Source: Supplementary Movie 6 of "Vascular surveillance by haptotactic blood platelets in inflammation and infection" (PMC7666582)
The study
The authors film platelets, small blood cells without a nucleus, on adhesive surfaces and in mice, and test how the actin cytoskeleton and its regulators affect their shape and behaviour. The Arp2/3 complex builds branched actin; the WASp and WAVE protein families activate it.

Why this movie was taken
It belongs to the tests of these activators. The text cites it for platelets from mice lacking Cyfip1, a WAVE complex subunit, in platelets. The file seems to join at least two clips; whether one shows another genotype or a drug (such as the Arp2/3 inhibitor CK666) is unsure. Isolated, activated platelets lie on a coverslip coated with fluorescent fibrinogen. The panels appear to be: left, phase contrast (grey); middle, labelled fibrinogen (green, brighter where there is more); right, overlay with clock. The clock, apparently min:s, reads 00:00 in the first frame and 19:40 in the last, and may restart between clips. Methods give 20 s per frame. No scale bar is visible.

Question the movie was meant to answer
How, if at all, do the outline and position of these platelets, and the fibrinogen around them, change over time?

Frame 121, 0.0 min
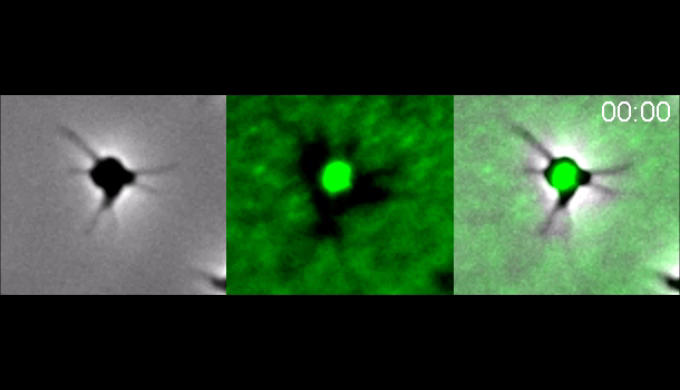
This platelet has already activated, gripped the coverslip and pulled fibrinogen off it before the clock starts. The caption just before the clip says that Arpc2-/- platelets cannot polymerise actin and stay immotile, so it presumably lacks ARPC2, a subunit of the Arp2/3 complex, and serves as the comparison for the Cyfip1-/- platelets named in the film's title. In platelets generally, the integrin αIIbβ3 binds fibrinogen outside the cell and connects to actin inside. Actin polymerisation pushes the edge out, and myosin II contraction pulls bound ligand inward. Unbranched actin bundles make finger-like filopodia, whereas branched actin, built by Arp2/3 under WAVE or WASp, makes the broad sheet called a lamellipodium. Human platelets lacking the Arp2/3 subunit ARPC1B spread as spiky cells with little sheet (PMC5382316).

The cell fits that picture: it keeps a compact, thick body, dark in phase contrast, and sends out several thin, straight filopodia with no clear lamellipodium between them. Filopodia need actin too, so the caption probably means branched actin. Fibrinogen is missing from lobes beside the body, several of them lying along the filopodia, and is concentrated in one intense deposit at the body. This fits ligand pulled inward along the protrusions, though the deposit could lie beneath, on or inside the cell. The patchy, several-sided clearing suggests pulling around a fixed point rather than a migration track, but one frame cannot show whether the platelet moves.

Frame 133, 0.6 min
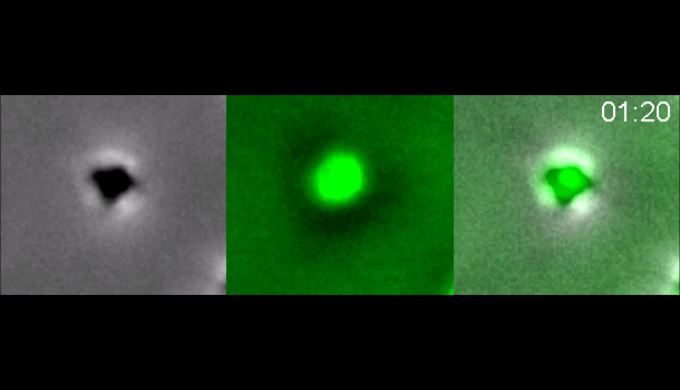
Over these 80 s the platelet keeps reshaping its margin without leaving its spot. Blunt corners of the body swell and withdraw within 10–30 s, mostly at the bases of filopodia: first on one flank, then below, then toward the opposite side by about 01:00. Several filopodia hold their directions throughout, so they probably act as anchored struts while actin assembly and myosin II tension shift locally around the body. No broad lamellipodium forms between them, and the protrusions pull in different directions, with none clearly becoming a leading edge.

The fibrinogen deposit stays with the body, and the cleared lobes keep nearly the same outline up to 01:00, so most ligand removal predates the movie and any further removal is slight. In the current frame focus is lost, so the missing filopodia, swollen deposit and apparently refilled clearing are not evidence of retraction or fibrinogen return.

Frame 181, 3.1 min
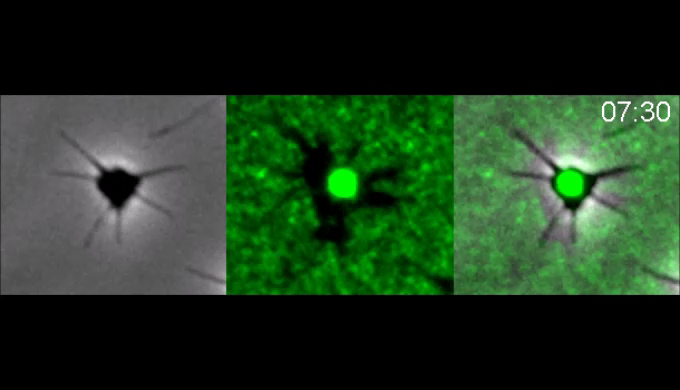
The platelet keeps shifting its body between existing filopodia instead of spreading or migrating. Filopodia and cleared lobes are all present again by 02:30, confirming that their earlier disappearance was defocus. Around 03:30 the body draws out toward the lower-right filopodium; by 07:30 it is a compact triangle with one corner at the base of the upper-right filopodium. Unbranched actin and myosin II tension are probably being redistributed among anchored struts, whose opposing pulls nearly cancel: the body and its deposit creep only about a tenth of the deposit's width toward the right relative to the coat. No broad lamellipodium appears between them.

The fibrinogen map changes in just one clear way. On the right, two cleared tracks lie close to filopodia, with fibrinogen left between them; between about 05:30 and 07:30 the upper edge of the upper track loses a narrow strip of fibrinogen and stays wider, as the body's corner settles at that filopodium's base. A platelet presumably without Arp2/3 can therefore still strip ligand, but only locally, without a moving edge to bring it fresh coat. A small remnant persists inside the lower lobe. The wide clearing on the left, now largely outside the body, may record an earlier, broader contact. The saturated deposit cannot reveal slow further collection.

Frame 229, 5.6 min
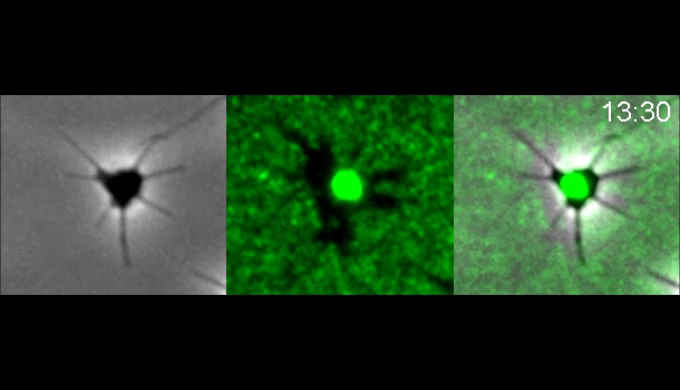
The platelet is still making filopodia but shows no sign of switching to sheet-like spreading. The filopodium below the body holds its length until 10:00, then shoots out within about 30 s, adding roughly two-thirds of the fibrinogen deposit's width, and keeps its new reach to 13:30, while the neighbouring lower-left one shortens or lifts out of focus. A burst of unbranched actin assembly at the tip probably drives the growth, so a platelet presumably without Arp2/3 can still polymerise actin, and the array is less fixed than "anchored struts" suggested. From about 08:50 a faint thin process also links the body's upper-right corner to a strand already lying farther out, becoming distinct by 11:20. It could be a new filopodium from this platelet or one reaching in from a neighbour.

The body remains compact and creeps slightly toward the right, carrying the fibrinogen deposit with it; since the start the deposit has moved about a quarter of its own width relative to the coat, perhaps as tension rebalances. No new clearing follows the lengthened filopodium, so extension alone has not visibly removed fibrinogen; that probably also requires firm integrin grip and inward pull. The right-hand tracks look shorter mainly because the glow of the approaching deposit fills their inner ends, while their outer parts stay dark, so ligand has not returned.

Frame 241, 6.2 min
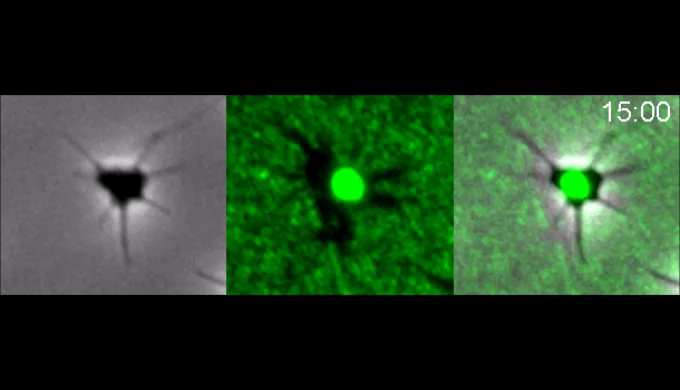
The platelet is still reshaping its margin in place, and after 15 minutes its body has neither spread between the filopodia nor moved off. The upper-left corner draws out by 13:40, the body rounds up at 14:10, both upper corners sharpen at 14:30, and by 15:00 the body is broader and flat-topped. Each change takes only 10–20 s and partly reverses, so these look like brief shifts in cortical tension or small protrusions at filopodial bases rather than sustained growth. The straight to slightly hollow upper edge at 14:30 and 15:00 is what a contractile cortex would make when stretched between two gripped points, though myosin II is not imaged here.

The long lower filopodium keeps its reach, so its earlier growth has stopped. The fibrinogen deposit barely moves and the left clearing keeps its outline. The right-hand tracks are still present, which argues against ligand having refilled them. Reshaping the body within an area already gripped therefore exposes little fresh fibrinogen to collect.

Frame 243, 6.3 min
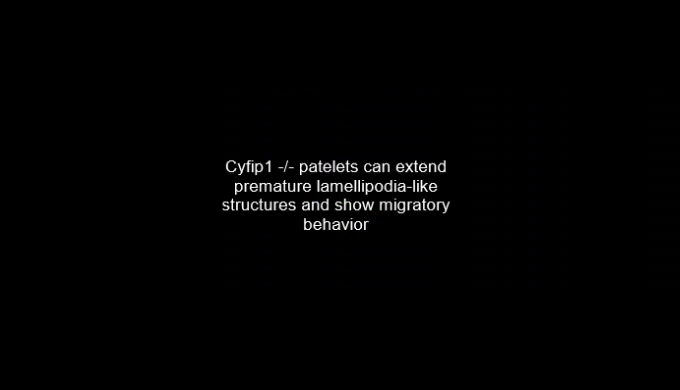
The first platelet, Arpc2-/- according to its caption, ends its 15 minutes still among its filopodia, with no sheet, a net creep of about a quarter of its fibrinogen deposit's width and almost no new ground cleared. No cell is in view now. A caption separates the clips and says that Cyfip1-/- platelets can extend "premature" lamellipodia-like structures and migrate. In later work, "premature" names the stage before full lamellipodia, beyond which Cyfip1-/- platelets do not pass on fibrinogen (PMC10886774). The migration claim is still to be checked against the cells that follow.

The two losses should differ. Without ARPC2 the branching machine itself fails, whereas Cyfip1-/- platelets lose much of their WAVE2 but keep normal ARPC2 (PMC10886774). Another activator could then drive Arp2/3: melanoma cells and fibroblasts without the WAVE complex can still build lamellipodia-like, Arp2/3-containing sheets (PMC9511706), and WASp or remaining WAVE might do this in platelets. A migrating platelet should carry its body and fibrinogen deposit along and leave a lengthening cleared track, unlike the fixed, many-sided clearing seen so far.

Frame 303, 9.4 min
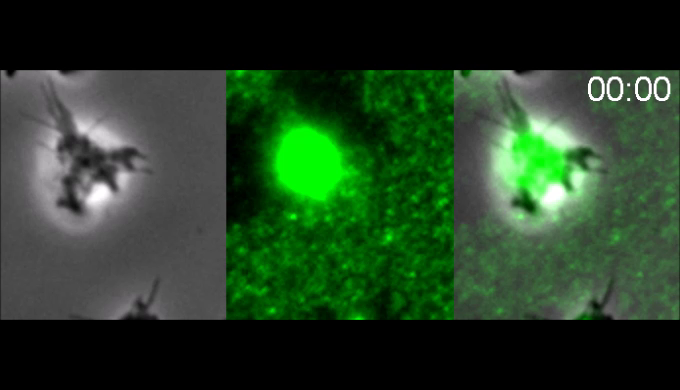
This second platelet, presumably Cyfip1-/- given the caption, has already activated and gathered fibrinogen before its clock restarts at 00:00, but it looks more polarised than the first. On its upper-left side, thin straight filopodia reach back over ground largely stripped of fibrinogen. To the right and lower left, it extends thicker, blunt, forked protrusions beside a coat that is still mostly intact. Those could be the small lamellipodia-like structures the authors mean, perhaps built by Arp2/3 through WASp or leftover WAVE activity, but they are lumpy and narrow, not one continuous sheet.

The large, saturated fibrinogen deposit sits at the body, as expected if αIIbβ3-bound ligand has been pulled inward. The lopsided clearing suggests earlier movement away from the upper left, though one frame cannot show motion, and another platelet at the upper edge may have cleared part of that area. If this platelet migrates, its blunt side should advance into fresh fibrinogen while the filopodia behind stretch or let go.

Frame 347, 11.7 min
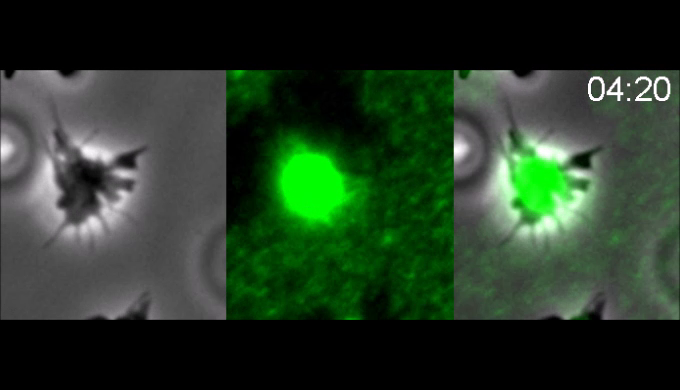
This platelet is slowly migrating. Over 04:20 its fibrinogen deposit travels about a third of its own width away from the old clearing, mostly toward the intact coat below, with quick steps in the first minute and after about 03:40 and little travel between. Most specks in the coat stay put, so this is not stage drift. Ground the deposit leaves behind is dark, lengthening the cleared track. Ahead, one bright fibrinogen speck shows ligand being gathered: it lies still until 02:00, jumps about a sixth of the deposit's width toward the body by 02:20, and has merged with the deposit by 02:40. Integrins coupled to contracting actin would pull it in this way. Softer focus from 03:40 makes the general dimming of the coat unreliable.

Behind, the rear process thins to a neck by 01:20 and frays into fine strands by 02:00–02:40; the side strands then shorten while one long strand stays out, as if some gripped filopodia let go under myosin II tension. In front, the blunt lower lobe merges into the body, and by 04:20 short filopodia fringe that side. The right protrusion becomes separate fingers, one with a small triangular web. I had expected a blunt front; instead filopodia and small webs share it, without a continuous lamellipodium.

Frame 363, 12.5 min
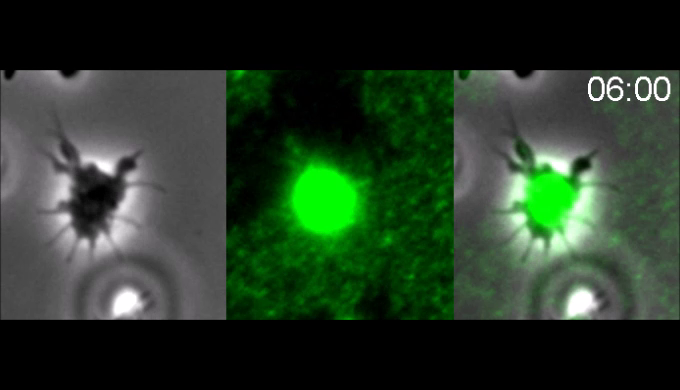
The platelet keeps migrating and has sped up: its fibrinogen deposit moves about another quarter of its width in 1:40, roughly twice the average pace of the first 04:20, with the fastest travel from about 04:00 to 05:40. It now heads diagonally toward the lower right, where before it went almost straight down, while marks in the coat stay put. Ground it has left is still dark when focus returns, whereas the coat ahead is intact almost to the body, so ligand is probably stripped close to or beneath the cell.

At the front, a paler, presumably thinner lobe tapers forward by 05:00; the dark body then fills it, and filopodia fan out from the rounded margin by 05:40–06:00. Small webs may therefore make room for the body, with myosin II tension probably drawing it forward against filopodial grips. Behind, the upper-left process becomes knobs on a narrow neck, still carrying a wisp of fibrinogen. The upper-right web, which I had counted as part of the front, hardly advances and becomes a stalked knob, now a trailing anchor.

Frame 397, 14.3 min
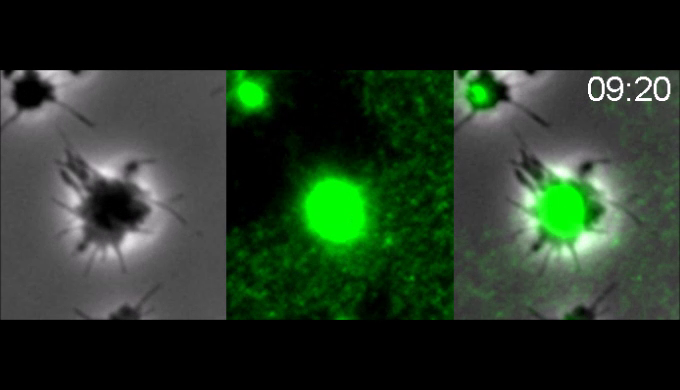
The platelet is still migrating but has slowed: its fibrinogen deposit advances only about a quarter of its width in 3:20, less than half the preceding pace, so that speed-up was one step and not a lasting acceleration. The front also turns. Travel is slightly faster between 07:00 and 08:20, and then almost wholly rightward. Lobes push out both below and to the right by 08:20; the right side then extends along an existing filopodium at 08:40 before partly drawing back, while the lower lobe shrinks into a rounded margin. Small protrusions may compete, with the body filling in where grip and actin assembly win. The right filopodium lengthens and swings downward, so it probably guides this advance.

Behind, the knobbed upper-left process splits into parallel strands, and the upper-right knob stays put on a thinning neck, as expected of anchors under tension that have not released. The fibrinogen wisp there fades, leaving dark ground, while coat ahead remains intact. Another platelet carrying its own deposit arrives over the old clearing by 07:20, abruptly and after out-of-focus bodies have drifted through the fluid, so it probably settled from suspension; by 09:20 it too has put out filopodia.

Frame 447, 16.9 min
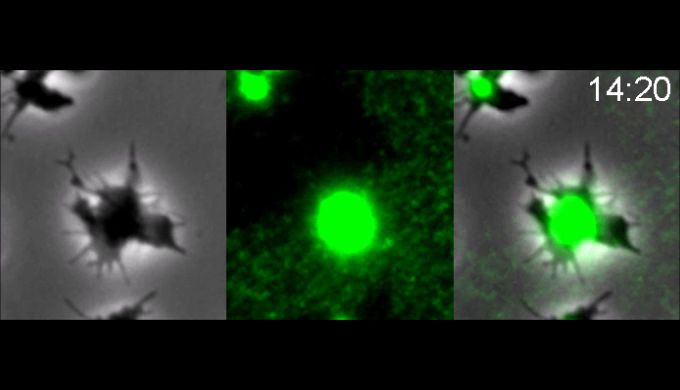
The platelet builds its clearest lamellipodia-like structure so far, while its body creeps on. By 10:00–11:00 its right margin gathers into a lower-right corner; by 12:20 a protrusion extends along a filopodium, and from 12:40 it becomes a paler, presumably thinner web between two filopodia whose tips project beyond it, joined to the body by a neck and still present at 14:20. A web that stops short of the filopodial tips matches the incomplete sheets described for Cyfip1-/- platelets (PMC10886774). Branched actin probably fills the gap between bundles there, through WASp or leftover WAVE activity, though membrane stretched between filopodia under tension could look similar.

The fibrinogen deposit follows lower-rightward by about a quarter of its width in 5:00, more slowly than before. A bright fibrinogen speck remains near the web's lower edge, in the same place as at the start of the clip, so protruding over the coat has not yet stripped it; removal probably awaits integrin grip and inward pull.

Behind, the upper-right knob stays put while a thin strand now projects beyond it, so this anchor may still protrude. The neighbouring platelet pushes a blunt lobe over already cleared ground, so fresh fibrinogen is not obviously required for making one.

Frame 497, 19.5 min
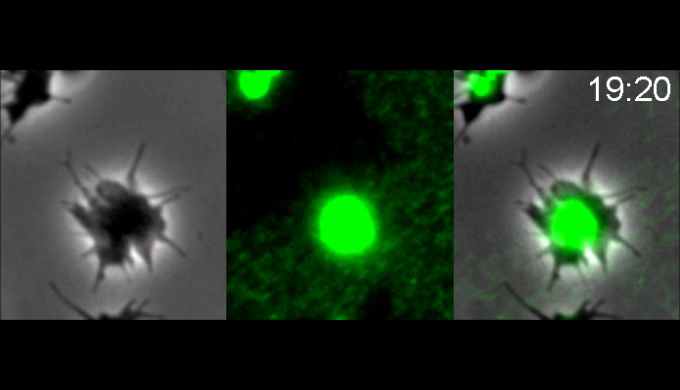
The platelet has stalled: it keeps making small lobes but no longer turns them into travel. Its fibrinogen deposit shifts hardly at all in 5:00 and the cleared track does not visibly lengthen. The lower-right web broadens onto the body by 15:00, then withdraws to a short, scalloped lobe by 16:00, while its lower filopodium stays extended; a tapered web fills back along that filopodium at 18:40 and is gone 20 s later. The web is therefore controlled separately from that bundle, probably by branched actin being built and then dismantled or pulled back by myosin II.

Blunt lobes now appear on several sides: below at 16:00–17:40, and by 19:20 a paler, rounded one over the cleared ground behind. Without one side dominating, their pulls probably cancel. The upper-right anchor loses its knob and its strand tilts rightward, so it has been remodelled and is not a fixed tether.

The fibrinogen speck by the web, still distinct at 14:40, largely vanishes by 15:00 and does not return when focus sharpens at 18:20. Its loss coincides with the web merging into the body, as if that contact finally gripped and gathered it. The neighbour's blunt lobe also withdraws by 16:00, so these structures are short-lived in both cells.

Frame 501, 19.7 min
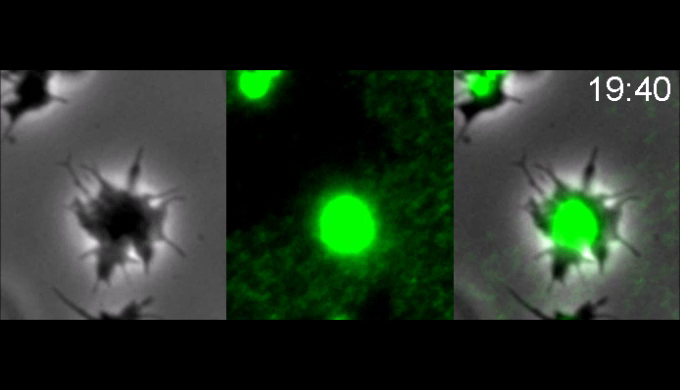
In its last 20 s the platelet takes back one lobe and pushes out another, still without travelling. The pale, rounded lobe over the cleared ground behind is gone by 19:40, leaving a tapered filopodial base, while the body's lower lobe advances as a blunt block along the lower-left filopodium, about to where a small knob sat at 19:20. Branched actin or cortical pressure could drive such filling along an existing bundle; the speed fits either. A swelling now also sits partway along the upper filopodium, perhaps cytoplasm or membrane moving along it. The fibrinogen deposit and cleared track do not change.

Overall, this presumed Cyfip1-/- platelet moved its deposit roughly one width, stripping ligand as it went, using short-lived lobes and webs among filopodia. That supports the caption: some sheet-forming ability and migration remain, although neither persists. The first platelet, captioned Arpc2-/-, made filopodia but no webs and crept only about a quarter of its own deposit's width, as expected if the remaining webs and travel need Arp2/3. One cell of each kind cannot prove that.

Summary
Platelets grip fibrinogen, probably through αIIbβ3, and actin and myosin II, neither imaged here, probably push the edge out and pull ligand in. Both platelets had already gathered a fibrinogen deposit when filming began.

In the first clip (00:00–15:00), captioned Arpc2-/- and so lacking an Arp2/3 subunit, the platelet stayed among its filopodia. Its body changed shape within tens of seconds, and one filopodium shot out at 10:00–10:30, so unbranched actin still assembled despite the caption's "cannot polymerize actin". No sheet formed. The body crept about a quarter of its deposit's width, and one cleared track widened slightly at 05:30–07:30.

In the second clip, the presumed Cyfip1-/- platelet used thick lobes, filopodia and small webs. Its deposit moved about one width toward intact coat, mostly by 09:20 and fastest at about 04:00–05:40, leaving dark ground behind. A bright speck was pulled into the deposit at 02:00–02:40. Rear processes thinned, split or shortened, as anchors under tension would. A web formed between filopodia by 12:40–14:20 and shrank to a short lobe by 16:00. The platelet then stalled until 19:40, with lobes appearing on several sides. Advance probably requires protrusion, grip and pull to favour one side.

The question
Largely answered for these two cells. Outlines change continually in both clips. The first platelet hardly moves (00:00 and 13:30), and its fibrinogen pattern stays nearly the same. The second moves slowly: at 00:00, 09:20 and 19:40 its deposit lies progressively farther into previously coated ground, and the cleared area lengthens behind it. The 12:40–14:20 frames best show a small lamellipodia-like web, and 16:00 shows that it did not last. This supports the captions: without ARPC2 the platelet is nearly immotile, whereas without Cyfip1 immature sheets and some migration remain. Supplementary Movie 4 gives a reference: control-compound (CK689) platelets have broad sheets and smooth-edged, often elongated tracks, and many CK666-treated ones leave star-shaped clearings around a central deposit, as here. This movie has no wild type and one cell of each kind, so it cannot show how much Cyfip1 loss impairs migration; a later study reports about 38% less Cyfip1-/- migration (PMC10886774). Defocus and the saturated deposit prevent measuring fibrinogen uptake.

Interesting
1. The second platelet moved from stripped ground toward intact coat. By removing ligand, it may create its own adhesive gradient. Low confidence: one cell, with starting polarity unexplained. Test: track many platelets on uniform, patterned and covalently fixed fibrinogen, comparing direction with local coat density.

2. The web withdrew between 15:00 and 16:00 while its lower filopodium stayed out, suggesting separate control of webs and bundles; the Arpc2-/- platelet made bundles but no webs. Moderate confidence in the separation, lower in the cause: branched actin is likelier, but stretched membrane could also make the web. Melanoma cells and fibroblasts without the WAVE complex can still build Arp2/3-containing sheets (PMC9511706). Test: image actin and Arp2/3 live, then add CK666 to Cyfip1-/- platelets, and test platelets also lacking WASp.

3. Reaching over fibrinogen may not be enough to remove it. In the first platelet, the filopodium lengthened without visible new clearing; in the second, a speck beside the web stayed until about 14:40 and was largely lost only as the web merged with the body. Moderate confidence in the observations; weak contact, low force or a strip too narrow to resolve could explain them. In Supplementary Movie 4, myosin II-inhibited platelets spread but cleared little coat, which supports a need for pull. Test: combine contact imaging by TIRF with integrin tension sensors, with and without blebbistatin to inhibit myosin II.

